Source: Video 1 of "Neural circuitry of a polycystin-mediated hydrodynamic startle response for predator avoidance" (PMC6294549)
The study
The authors examine how planktonic larvae of the marine annelid Platynereis dumerilii respond to disturbances in the surrounding water, combining behavioural filming, calcium imaging, gene mutants and electron-microscopy circuit reconstruction.

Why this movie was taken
It is part of the basic description of behaviour in untethered animals. One larva at the nectochaete stage (about 3 days old, presumably wild type; the caption does not say) is filmed in a glass-bottom dish of sea water. These larvae swim with segmental bands of beating cilia and have three trunk segments, each with two pairs of parapodia (side appendages) bearing spiny chaetae; none of these is labelled in the frames. A vibration motor glued to the dish bottom was switched on for 100 ms according to the methods. Single greyscale panel, no fluorescent marker described. The printed clock is in seconds relative to stimulus start (0), from -0.54 to 2.64 s; frames appear to be about 0.06 s apart (methods state 15 frames per second). Scale bar 250 µm.

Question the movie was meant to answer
What, if anything, changes in the larva's movement and body shape around and after the vibration, and over what time?

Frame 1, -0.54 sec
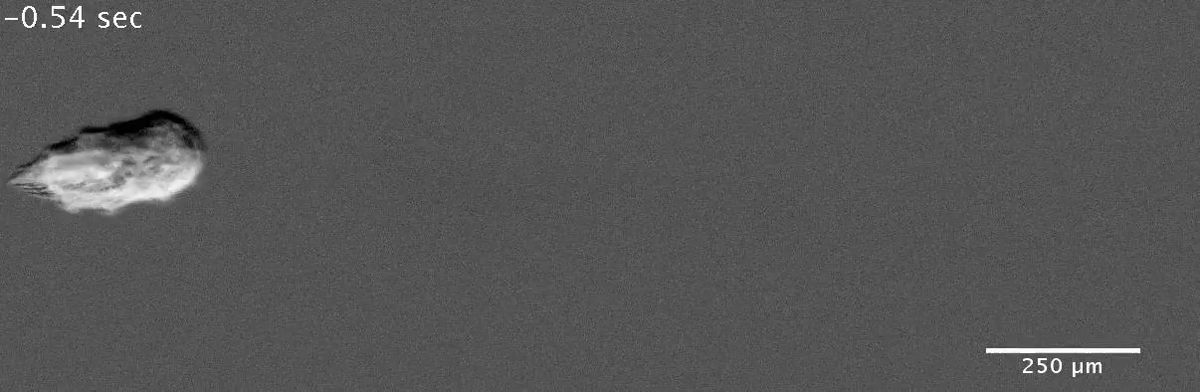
The nectochaete larva is a small swimmer with two motor systems. Multiciliated cells in segmental bands beat to propel it, while trunk muscles bend or shorten the body and move the parapodia with their chaetae. In other work on Platynereis, ciliomotor neurons make all bands alternate between beating and synchronous arrest. The two systems are not fully separate: two pairs of ventral motor neurons contact both ciliary bands and longitudinal muscles, while a third pair contacts cilia only (PMC5531833). Annelids of this kind also carry ciliated sensory cells that project into the water, plausible detectors of a vibration. The pulse therefore tests whether a brief water disturbance reaches cilia, muscles or both, and how fast.

The larva is now undisturbed, about half a second before the stimulus. It is roughly 320 µm long including the chaetae, with a broad, rounded end that is probably the head and a tapering rear where fine chaetae trail close together. The chaetae and parapodia lie back along the trunk, leaving only low bumps on the flank, so the body is streamlined as expected for ciliary cruising. One frame cannot show swimming, and the cilia are not resolved; forward travel must be judged from displacement in the coming frames.

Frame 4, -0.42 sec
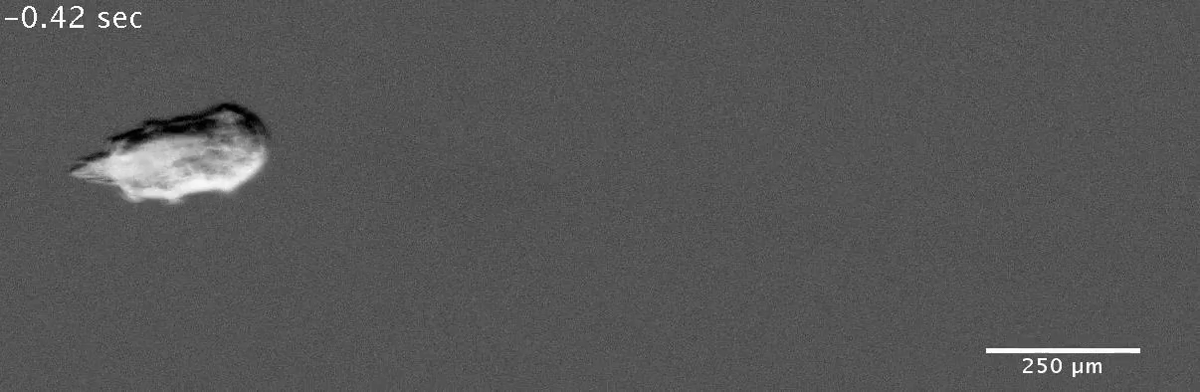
The larva is swimming forward under ciliary power: in 0.12 s it advances about 105 µm, roughly a third of its length, or about 0.9 mm/s. This confirms that the rounded end leads. At this size and speed viscous drag would halt a coasting body almost at once, so sustained travel implies that ciliary bands are beating now, although the cilia themselves are not resolved. Drift in moving water is less likely, because the path runs close to the body's long axis.

The trunk muscles seem to hold a steady posture. Body length hardly changes, no bending wave passes along the trunk, and the chaetae stay swept back beside the tail. The shading along the flank shifts while the outline keeps its shape, probably because the larva rolls about its axis, as Platynereis larvae do when swimming. The two steps differ somewhat in length, but two intervals are too few to call that slowing. This is the baseline against which the vibration will be judged.

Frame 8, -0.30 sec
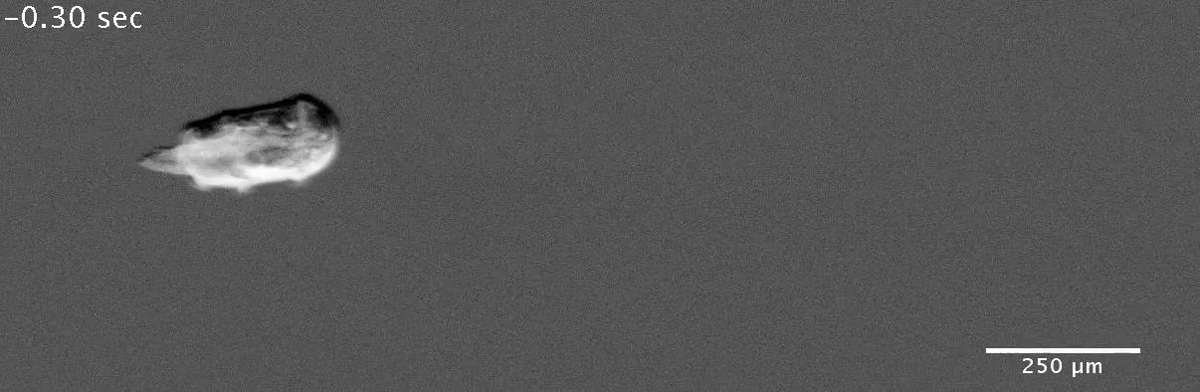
The larva keeps cruising, so its ciliary bands are evidently still beating without a sustained arrest. It covers about 115 µm in 0.12 s, or just under 1 mm/s, in two nearly equal steps. This is slightly faster than over the previous interval, so the uneven steps seen earlier were not the start of a slowdown. Because viscous drag would stop the body almost immediately, such even progress needs continuous thrust, although brief changes in beating between frames would be missed.

The trunk muscles still hold the body straight at an unchanged length of roughly 330 µm including the trailing chaetae, which remain folded rearward. The low parapodial bumps keep their spacing along the flank. Small surface features near the head shift sideways across the body while the outline barely changes, which adds modest support for a slow roll about the long axis, though changing illumination contrast could contribute.

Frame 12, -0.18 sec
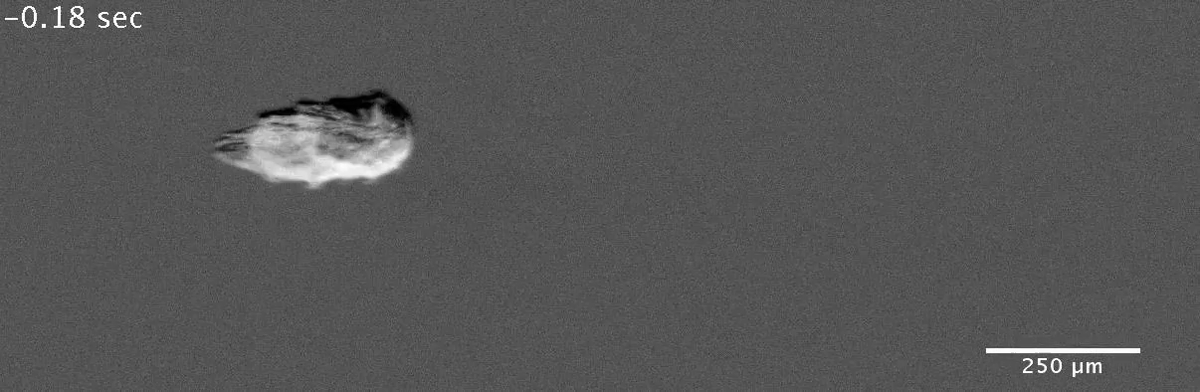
The larva is still cruising, with its ciliary bands evidently supplying continuous thrust. It advances about 120 µm in 0.12 s, roughly 1 mm/s, with head and tail moving together. Because this is at or slightly above the earlier speeds, there is no sign of ciliary arrest before the stimulus.

The trunk is probably rolling about its long axis, and the evidence is now stronger. Fine lengthwise streaks, likely bundles of chaetae folded against the body, come into view along one flank and become more distinct, while the rearmost parapodial bump on the opposite flank fades from profile. Active spreading of the chaetae could also expose them, but it should widen the silhouette; instead they stay swept back and body length remains about 325 µm. Trunk muscles are thus holding the streamlined posture while the cilia probably drive both advance and roll, as in helical swimming by other ciliated larvae.

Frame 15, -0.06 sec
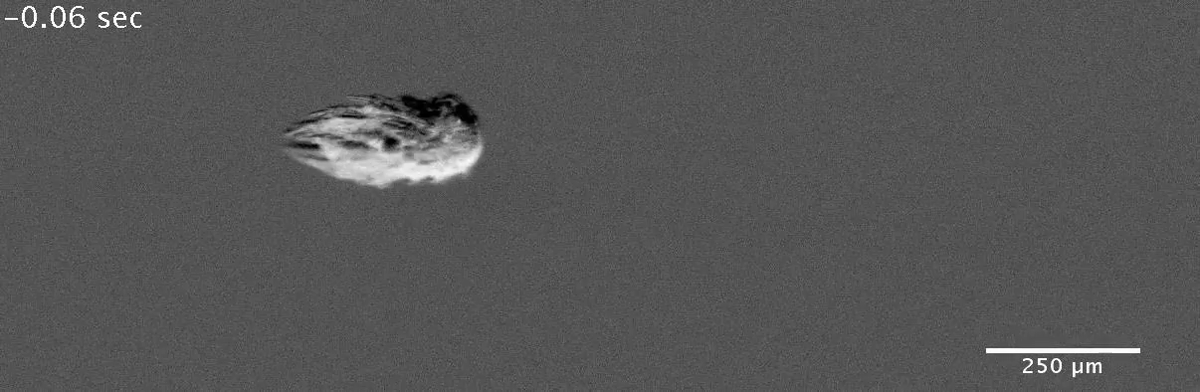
The larva reaches the last moment before the stimulus still cruising, so its ciliary bands must still be delivering thrust. It advances about 115 µm in 0.12 s, with the second step only slightly shorter than the first, a difference within the earlier variation. Over the whole baseline it has averaged about 0.95 mm/s, with no sustained arrest. Its body axis has meanwhile swung by about 10°, a gentle curve that would fit a helical path rather than a steered turn.

The trunk muscles hold the same straight posture: length stays near 325 µm, width is essentially constant, and the chaetae remain folded toward the tail. More chaetal bundles separate into distinct streaks along one flank without widening the body, favouring continued roll over active spreading. A dark spot also comes into view at mid-body, about 155 µm behind the head front. It is probably one of the lipid droplets that the gut cells keep from the egg's yolk supply; normal larvae have four (PMC3027123). Arrest or spreading after the pulse should therefore stand out against this baseline.

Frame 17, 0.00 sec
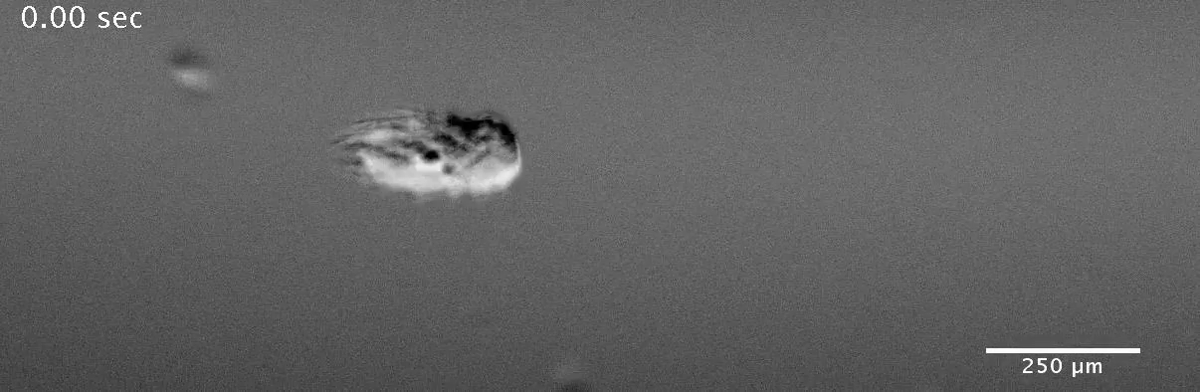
The vibration has reached the water, but the larva shows no clear ciliary arrest yet. Its head advances about 60 µm in 0.06 s, at or slightly above cruising speed. Most of that travel could predate the pulse, so this step cannot exclude cilia that are only now stopping. The body also shifts about 20 µm sideways, probably carried by the shaking dish or water rather than steered, since the fixed background is displaced too.

No muscular response can be established yet. The trailing chaetae show as separate strands and overall length reads about 5–10% shorter, but vibration blur and the altered background could hide the tapering tip. The front half of the trunk gives no sign of contraction: the mid-body spot still lies about 150 µm behind the head front, as it did before the pulse. The chaetae still point rearward and the body has not widened, so there is no clear parapodial spreading. Any response by the muscles must therefore begin at about this moment or later, within the limit of one frame.

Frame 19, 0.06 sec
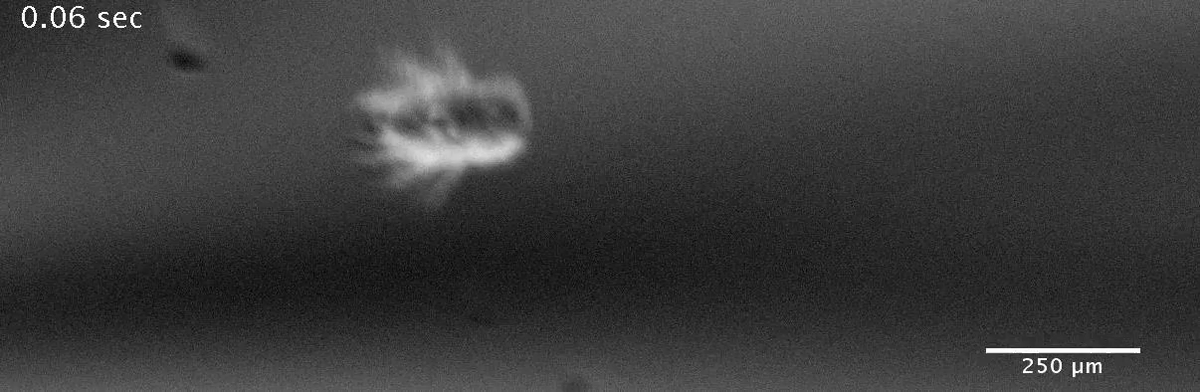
The larva now shows a startle-like response in which both motor systems appear to change within about one frame of the pulse, while the 100 ms vibration may still be running. Parapodial muscles have probably swung the appendages outward on both sides: fan-like chaetal tufts stand out from the mid and rear trunk, nearly doubling tip-to-tip width from about 140 to 260 µm. Shaking blurs this frame, but it cannot explain discrete, oblique tufts on both flanks when the head remains about as wide as before.

The head advances only about 15 µm, against 50–60 µm per frame while cruising. Ciliary arrest is the likely cause, though added drag from the splayed chaetae and dish motion could contribute; the larva is also displaced sideways by about 50 µm. Overall length reads roughly 290 µm. In other work the Platynereis startle combines whole-body contraction with raised parapodia (PMC9876572), so longitudinal muscles may be shortening the trunk too, but swinging the rear chaetae outward would by itself shorten the outline. The speed and bilateral symmetry suggest a short mechanosensory pathway reaching muscles and probably ciliary bands together.

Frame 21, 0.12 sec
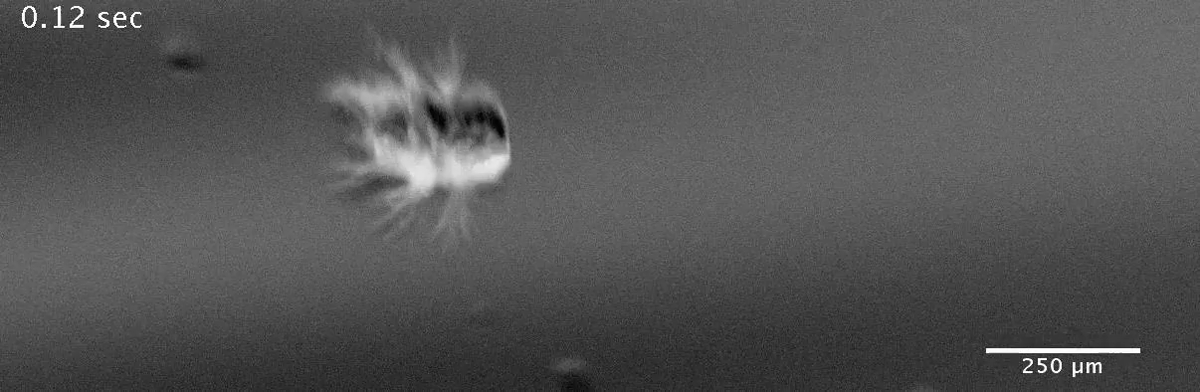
The startle posture is still developing: parapodial muscles have swung the appendages farther outward just after the nominal 100 ms pulse. Tip-to-tip width rises from about 260 to 340 µm, and separate chaetal fans now appear on both flanks. The foremost pair stands almost perpendicular to the trunk, while rear fans remain angled backward. The head front looks blunt and squared, as it might if the body is being drawn in, but residual blur broadens it and the splayed tail chaetae confound length (about 300 µm), so contraction of the longitudinal muscles is possible rather than shown.

The larva has stopped advancing and shifts backward about 35 µm. This strengthens the case for ciliary arrest, although the cilia remain unresolved. The displaced background marks hardly move over the same interval, so the dish does not carry it back. Parapodia swinging forward could push the body backward in this viscous regime; residual water motion is another possible cause, since the body also moves sideways. The erect chaetae probably make the larva harder to swallow.

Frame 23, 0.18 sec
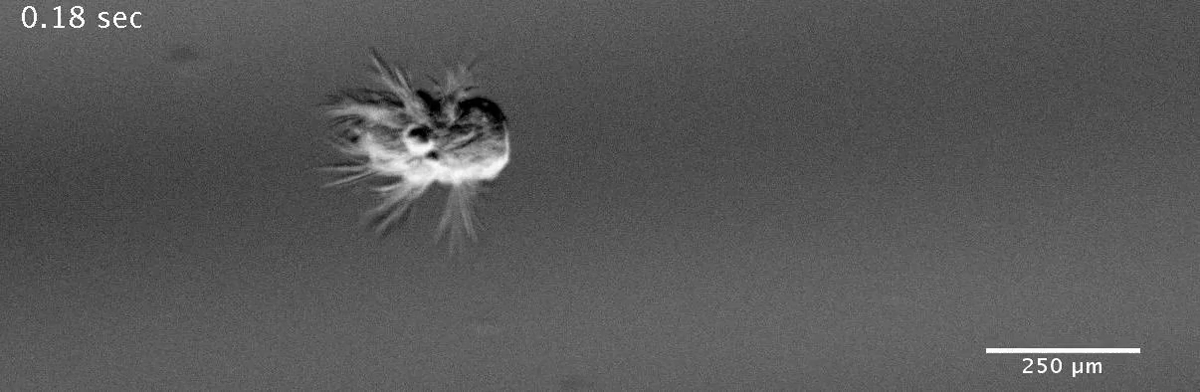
The larva is now holding the startle posture rather than building it. Parapodial muscles keep the appendages raised after the nominal pulse has ended, with tip-to-tip width about 335 µm, within measurement error of the previous frame. The erection was therefore essentially complete by about 0.12 s. Individual chaetae are now sharper, confirming discrete fans on both flanks. The foremost pair still stands roughly perpendicular to the trunk, while the rear fans angle backward.

The head front moves only about 5 µm, whereas cruising would have carried it 50–60 µm. With most of the vibration blur gone, this near standstill strengthens the case for ciliary arrest, although drag from the splayed chaetae could hide weak beating. The backward shift has also ended, fitting a brief push from the parapodial swing or from water motion, but not sustained ciliary reversal. The head front looks flattened, yet the large mid-body spot lies about 150 µm behind it, as at the start of the pulse, so the front half of the trunk has not measurably shortened. Parapodial output seems to outlast the stimulus, though passive relaxation may simply be slow.

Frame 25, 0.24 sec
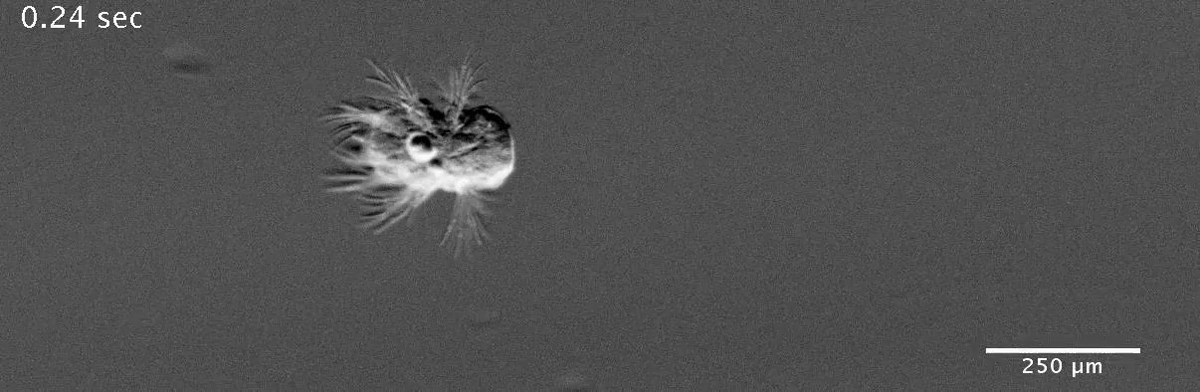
The larva is holding the startle posture, now about 0.14 s after the nominal end of the pulse. Tip-to-tip width stays near 330 µm and overall length near 310 µm. The foremost pair of chaetal fans still stands almost perpendicular to the trunk. One mid-trunk fan sits slightly closer to the flank, but the other fans do not follow, so this is not yet a recovery. Parapodial muscles are probably still active, though slow passive relaxation remains possible.

The larva makes no clear headway of its own. It shifts about 6 µm forward and 20 µm sideways, but the background marks move by much the same amount, so the dish or image is probably still settling. Cilia therefore seem to remain arrested or too weak to move the splayed body. The mid-body spot is now a sharply round object with a bright rim, which favours a refractile lipid droplet of the gut over an end-on parapodium.

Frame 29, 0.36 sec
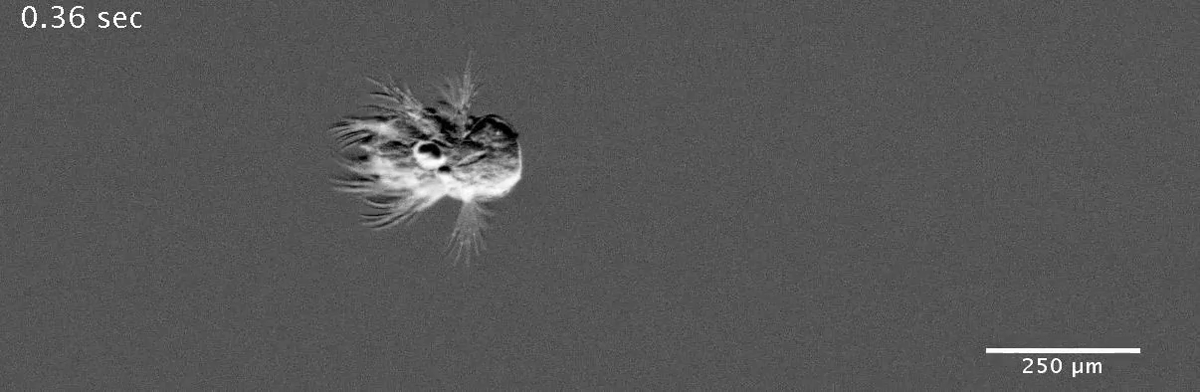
The larva is still largely in the startle posture, but its parapodial muscles may be starting to relax unevenly along the trunk. The mid-trunk fans on both flanks sink progressively toward the body axis, by roughly 15–20 µm. This extends the hint seen on one fan earlier, and the two-sided change argues against simple roll. The foremost pair stays erect with only a slight rearward lean, keeping tip-to-tip width near 340 µm. Head-to-droplet distance (about 150 µm) and overall length (about 310 µm) are unchanged, so the trunk itself shows no change in length.

The body barely moves at first, then shifts about 11 µm forward and 11 µm sideways in the final 0.06 s. The displaced background marks have disappeared, so dish settling no longer explains this well. Weak ciliary beating may be resuming against the drag of the fans, but the oblique path fits residual water drift equally well. Sustained headward movement would be needed to show that ciliary arrest has ended.

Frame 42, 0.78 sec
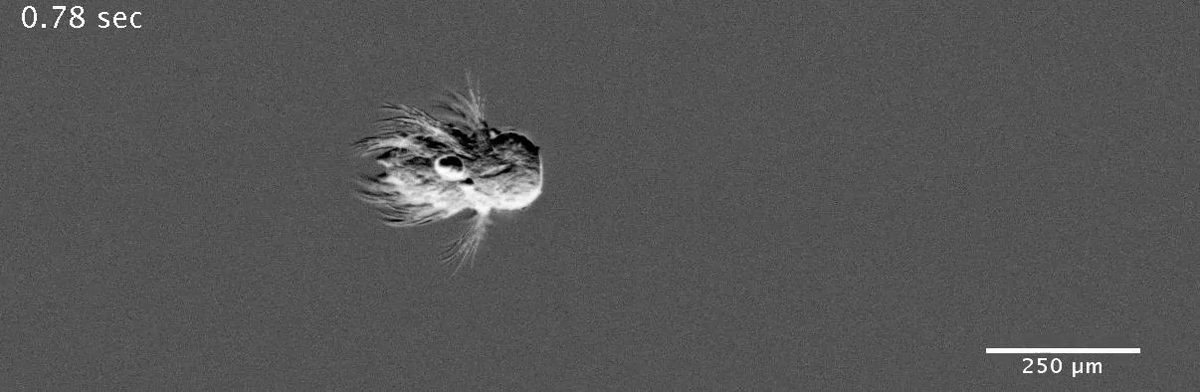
The parapodial muscles are now relaxing, or the parapodia are being actively drawn back, and recovery is much slower than the roughly 0.12 s erection. The mid-trunk fans fold first, sinking another 20 µm or so toward the body on both flanks. The foremost pair begins leaning clearly rearward only in the second half of the interval, one side ahead of the other, and tip-to-tip width falls from about 345 to 325 µm. The change therefore spreads from mid-trunk to the foremost pair, confirming the uneven relaxation suspected earlier. Body length (about 305–310 µm) and head-to-droplet distance are unchanged.

The larva also starts creeping headward. It gains almost nothing in the first 0.12 s, then about 30 µm over the next 0.3 s (roughly 0.1 mm/s, a tenth of cruising), while sideways drift fades. From about 0.66 s a soft, blurred fringe appears along both rear flanks of the head, where the main ciliary band (prototroch) lies; it was faint or absent at 0.30–0.60 s. Prototroch cilia have therefore probably begun to extend or beat again, although single cilia are not resolved and the fan rays leaving this region could add to the change. The rearward-folding fans could also push the body slightly forward. Normal cruising has not returned.

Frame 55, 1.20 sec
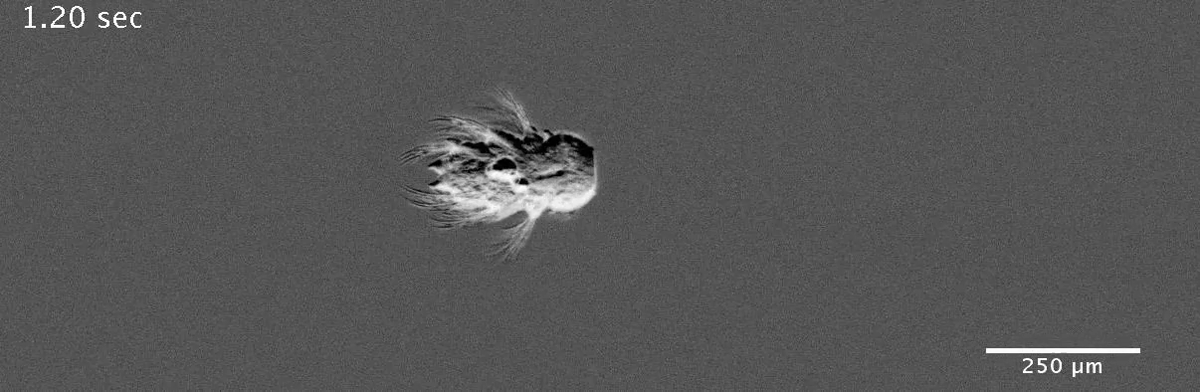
The larva's cilia are very probably driving it forward again while its parapodia continue to fold. It creeps only about 25 µm in the first 0.24 s, still near 0.1 mm/s, then covers about 65 µm in the last 0.18 s, roughly 0.35 mm/s or over a third of cruising speed. The change is abrupt: steps jump from about 7 to 21 µm at 1.02–1.08 s, more than a gradual fall in drag would give. The path follows the body axis with almost no sideways drift, and the blurred fringe at the prototroch persists on the rear flanks of the head.

The foremost fans now lean rearward on both sides, narrowing tip-to-tip width from about 325 to 280 µm. This folding is steady or slightly slowing as the larva accelerates, so it cannot easily power the motion, as it might have earlier. Restored ciliary thrust fits better; whether all bands have restarted cannot be seen. In other work, spontaneous arrests end almost together in all bands, the trunk bands about 20 ms after the prototroch (PMC5531833).

Trunk length gives no sign of change: overall length stays near 310 µm and head-to-droplet distance is the same. The cilia thus appear to recover before the parapodia do.

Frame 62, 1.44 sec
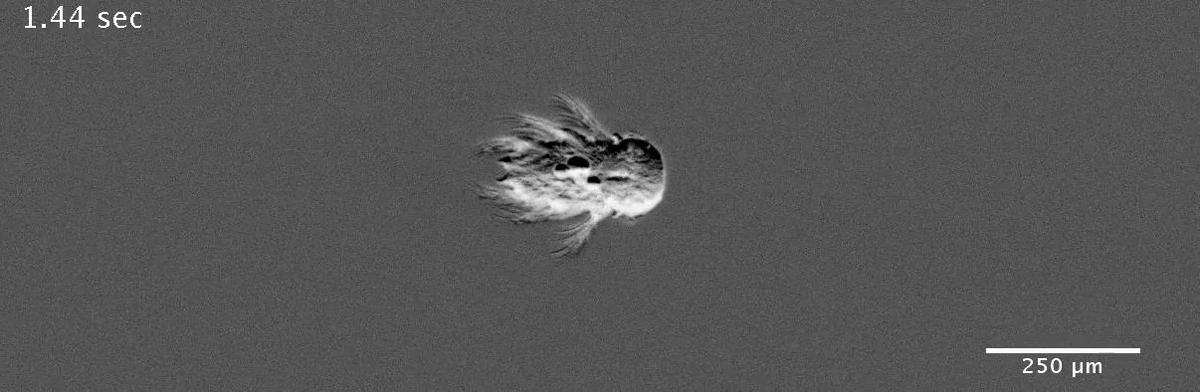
The larva is now swimming steadily but at reduced power, so its ciliary bands are evidently beating again while its parapodia still fold. It advances about 110 µm in 0.24 s, or 0.46 mm/s, roughly half its cruising speed. The first step is slightly shorter and the last three are nearly equal, so the earlier acceleration has largely levelled off. Drag from the spread chaetae probably limits the speed, though some bands could still be inactive or beating weakly.

The foremost fans lean farther rearward, one side slightly ahead of the other, narrowing tip-to-tip width from about 280 to 260 µm. This slow, small motion cannot easily sustain such even progress, strengthening the case for ciliary thrust.

The squared front of the head rounds out in this interval. That could be the head and anterior trunk relaxing, but a smaller droplet also emerges behind the larger one and a dark streak turns toward the body axis, so slow roll or tilt as swimming resumes could produce the same change. Overall length (about 310 µm) shows no matching increase, and head-to-droplet distance is not increasing.

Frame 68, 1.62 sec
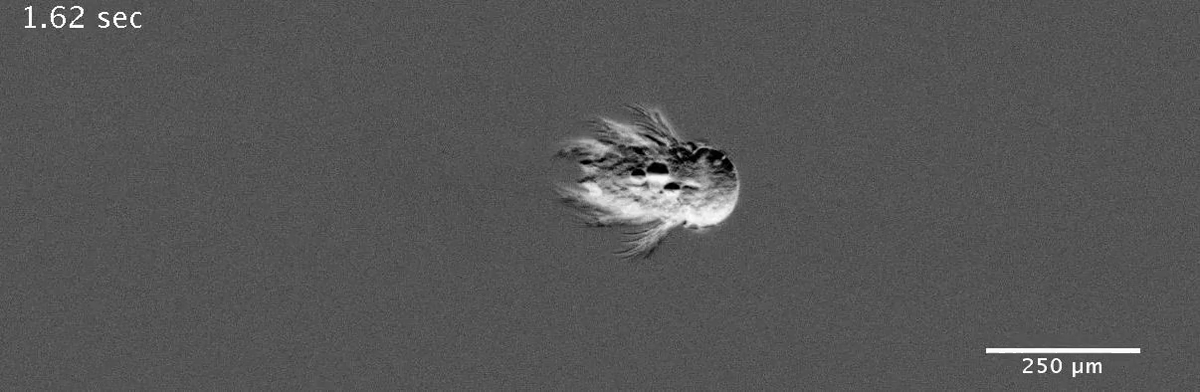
The larva's swimming is recovering further, so its ciliary bands are delivering more effective thrust. It advances about 120 µm in 0.18 s, averaging 0.67 mm/s, or about 70% of cruising speed. The steps are uneven (about 40, 33 and 48 µm), so only the average is secure, but the levelling-off noted earlier was at most brief.

The foremost parapodia keep folding slowly, one side more clearly than the other, narrowing tip-to-tip width from about 265 to 250 µm. So small a change probably reduces drag too little to explain all of the gain, suggesting that ciliary output is also rising, through stronger beating or more active bands; these frames cannot separate the two.

Overall length reads about 305 µm. Head-to-droplet distance falls by roughly 7 µm or slightly more, but the dark streak beside the droplets also foreshortens and their spacing shifts slightly. Slow roll or pitch therefore explains this better than muscle contraction. Propulsion is still recovering ahead of parapodial posture.

